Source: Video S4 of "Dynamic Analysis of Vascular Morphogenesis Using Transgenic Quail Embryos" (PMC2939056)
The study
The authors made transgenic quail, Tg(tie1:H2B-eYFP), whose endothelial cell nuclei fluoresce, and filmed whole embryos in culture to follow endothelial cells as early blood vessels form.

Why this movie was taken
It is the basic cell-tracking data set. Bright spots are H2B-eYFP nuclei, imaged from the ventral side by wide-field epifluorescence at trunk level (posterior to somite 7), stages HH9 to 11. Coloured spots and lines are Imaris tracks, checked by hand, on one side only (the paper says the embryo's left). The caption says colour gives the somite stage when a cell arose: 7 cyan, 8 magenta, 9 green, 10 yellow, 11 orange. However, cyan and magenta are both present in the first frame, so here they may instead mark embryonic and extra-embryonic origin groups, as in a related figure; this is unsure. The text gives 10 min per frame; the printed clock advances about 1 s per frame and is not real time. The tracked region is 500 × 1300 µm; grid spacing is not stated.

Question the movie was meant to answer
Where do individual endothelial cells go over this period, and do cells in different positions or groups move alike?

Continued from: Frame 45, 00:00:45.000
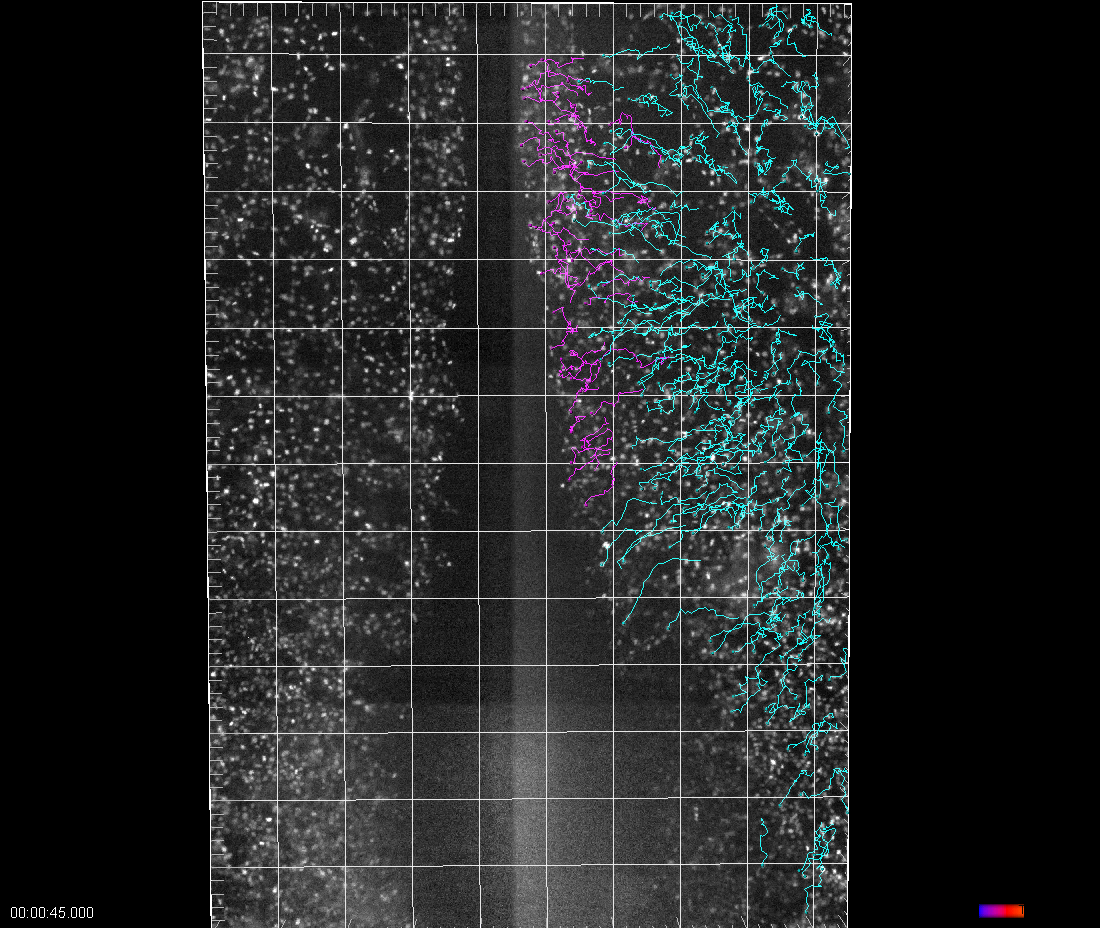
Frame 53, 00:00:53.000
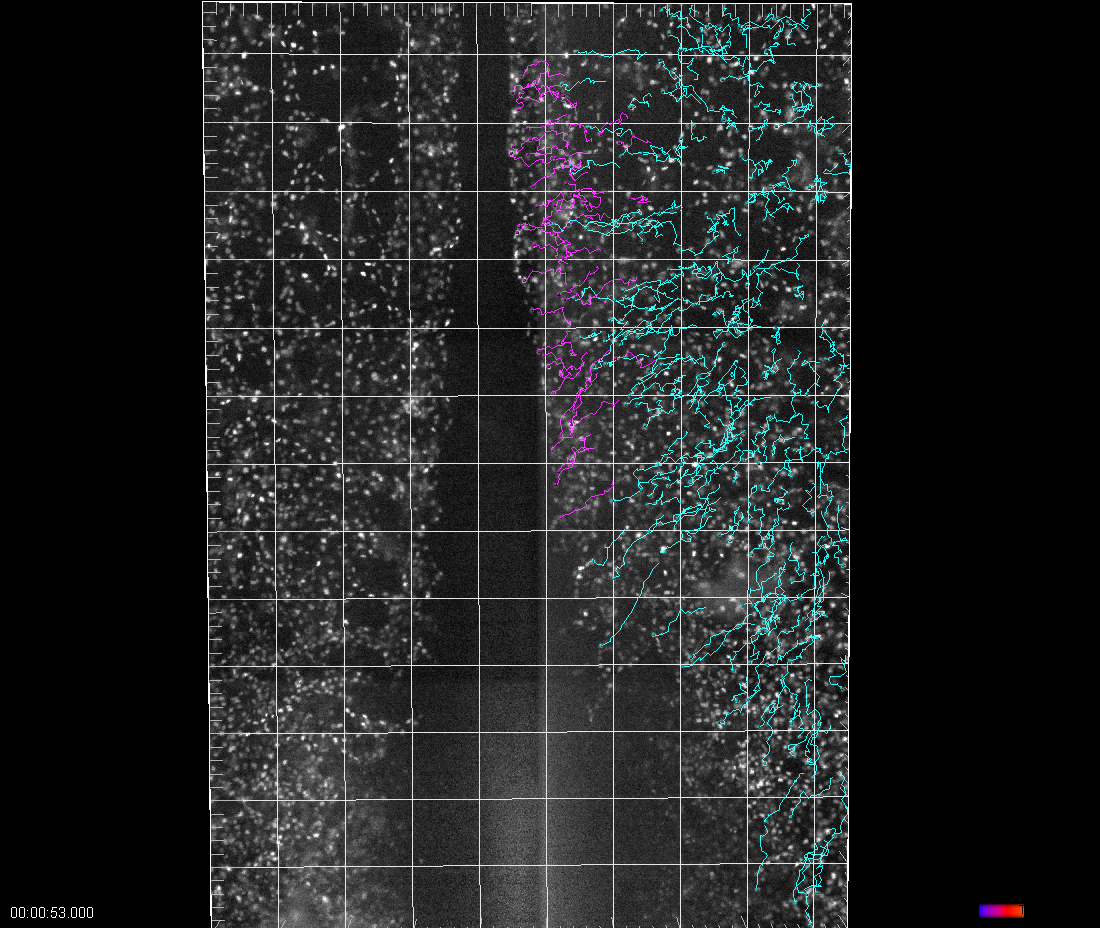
The posterior front is becoming a continuous aortic border while it extends tailward. Over about 80 minutes, the rearmost medial endothelial cell runs inward to meet its neighbours' line, and the leading lateral cells and the runner continue diagonally. Faint nuclei accumulate behind the runner and reach farther tailward in sequence, untracked, so arrival and new tie1 expression remain indistinguishable. Only at its rear does the untracked flank's border advance toward the midline; there the strip narrows from both sides, supporting a bilateral head-to-tail wave. Trunk stretching continues, with tailward shift again largest at the rear.

Elsewhere, nearly the whole untracked flank shifts away from the midline by several micrometres. Part of the anterior shift I read as remodelling may therefore be sideways displacement of the embryo or imperfect alignment. The tracked border moves inward by more, roughly 20 µm, so the anterior strip still narrows.

A few lateral cells now lie within the anterior medial band, but most stay in short, tangled paths. On the untracked flank, nuclei border cell-poor patches. These are probably avascular islands within the plexus, because in a companion recording with an endothelial membrane label similar gaps are ringed by vessels, though nuclear labelling alone cannot exclude lumens.

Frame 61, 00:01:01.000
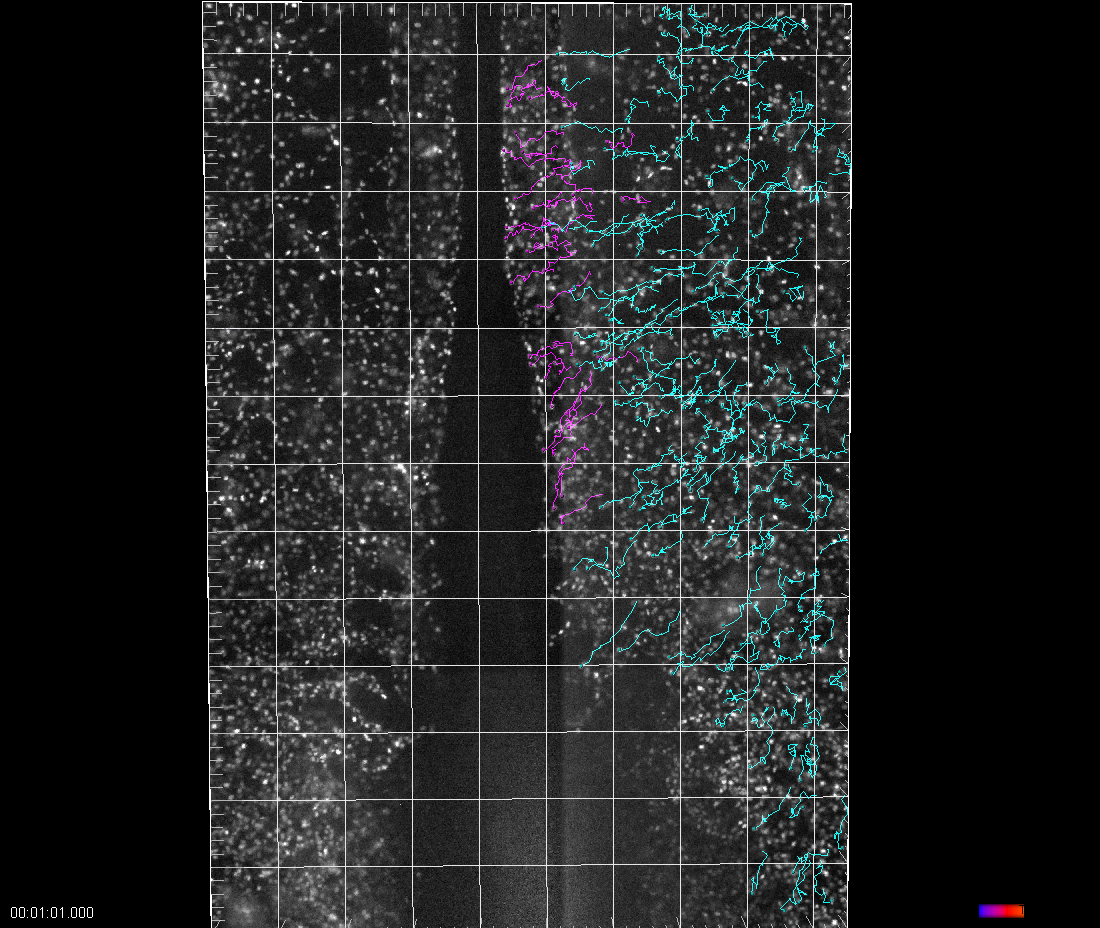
The aortic region is now taking on a defined inner edge on both flanks. Over about 80 minutes, endothelial nuclei along the anterior trunk line up in narrow, almost single-file rows facing the midline, as expected if cells are joining into the medial wall of each dorsal aorta, though nuclei cannot show junctions or a lumen. On the untracked flank, a second row roughly 90–100 µm farther out marks the lateral side of the same band, so the population is acquiring the outline of a broad vessel. The tracked border moves inward by roughly 10–15 µm, while the opposite one holds within a few micrometres, retreating slightly only at the front. The anterior strip therefore still narrows, mostly from the tracked side, and real convergence must account for that even if the embryo has shifted a little sideways.

The posterior front keeps filling in. The runner continues inward and tailward, but untracked nuclei now lie closer to the midline than it does, so it is one member of a broader advancing margin rather than its leader. The rearmost medial cell barely advances while other nuclei occupy the edge beside it, perhaps because it has settled within the forming vessel.

One far-anterior lateral cell runs straight into the medial band, while most other lateral cells remain in plexus-like, tangled paths.

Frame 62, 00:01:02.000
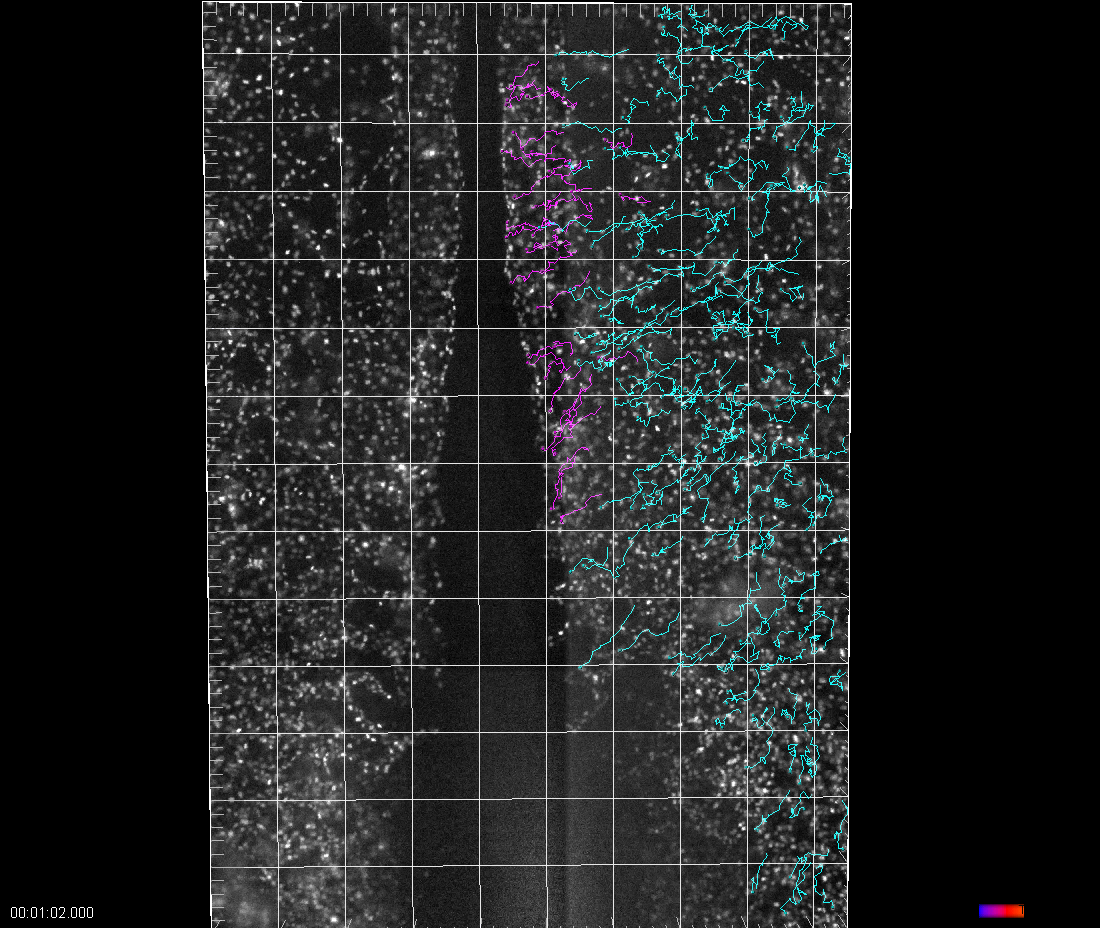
Over about 10 minutes, the vascular pattern barely changes. The endothelial nuclei facing the midline keep their near single-file rows on both flanks, and the cell-poor strip stays open without measurable narrowing. The rows persist from one frame to the next, which supports real alignment along the forming aortic edge, though one interval cannot show that the cells have stopped moving.

The runner and the leading lateral cell ahead of it add only tiny inward steps, and most lateral cells just jitter. The front therefore probably advances by small steps that add up over hours, and a single step is too small to separate migration from tissue displacement. The untracked nuclei beside and behind the runner are still there, consistent with a broad margin. Some nuclei at its inner edge look clearer, but an image seam has shifted across them, so this is not good evidence of new tie1 expression or recruitment.

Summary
Tie1-expressing endothelial cells assemble vessels on both flanks of the quail trunk. Nuclei show positions and movement, but not cords, lumens or cues. Times assume 10 min per frame; sizes are rough and take the tracked length as 1300 µm. At the start, cells are dense laterally and sparse near the midline. Over the first 2 h (clock 0–11), medial cells move inward to a shared line while most tracked lateral cells wander, the untracked flank shifts inward as a sheet, and a small cluster near the posterior midline slides tailward past both flanks. By about 5 h (28), mid-trunk lateral cells follow in parallel, and the medial border shifts inward. From about 6 to 9 h (37–53), the front extends inward and tailward, with new nuclei appearing behind it. Tailward shift grows toward the rear on both flanks, as expected if the trunk is stretching. By about 10 h (1:01–1:02), near single-file rows face the midline anteriorly on both flanks. The strip between them has narrowed at the front from roughly 270 µm to about 70 µm and remains wider behind. This fits head-to-tail assembly of paired dorsal aortae, which in other avian work move toward the midline from HH10 and fuse by HH13 (PMC7717972). Active migration, tissue convergence and axis elongation probably all contribute; these nuclei cannot fully separate them.

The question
The movie answers partly. It clearly shows where tracked cells go, and that they do not move alike. Medial cells travel fairly directly inward and collect along the midline border (11, 28). Lateral cells vary: many follow tangled paths, mid-trunk cells run inward later (28), and posterior cells take tailward diagonals (53). A few lateral cells enter the medial band (53, 1:02), so starting position biases destination without fixing it. Only two track groups appear in these frames, favouring position or origin over birth stage, but their identity stays unproven. Tracks cover one flank, trails expire after about 3 h, and tissue motion is not subtracted. The shared tailward stretch shows that part of every posterior track is probably tissue movement, so intrinsic motility is not resolved.

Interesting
1. The flanks converge unequally, and the inequality reverses. Early on (2–9), the untracked flank moves inward by roughly 30 µm while tracked lateral cells hardly do; after clock 28, the tracked anterior border moves in by roughly 70 µm while the opposite one makes no lasting advance. Embryo displacement or imperfect alignment probably contributes, because late on (45–53) the untracked flank shifts outward along almost its whole length. A real left-right difference has low confidence. Registering movies to a labelled notochord and tracking both flanks would test it.

2. Lateral cells intermix with the medial band, so the aortic region may have mixed origins. Overlap in projection is fairly certain; incorporation into the aortic wall is not. Photoconverting lateral cells, then sectioning with endothelial and junction markers, would test it.

3. Nuclei appear in sparse tissue around and behind the posterior runner, then persist as the front advances. This could be local tie1 activation or arrival of already labelled cells. A growing front is likely; its source is unknown. Imaging an earlier angioblast marker alongside tie1 in three dimensions would separate these, and labelling the matrix would show how much tissue flow carries the cells.

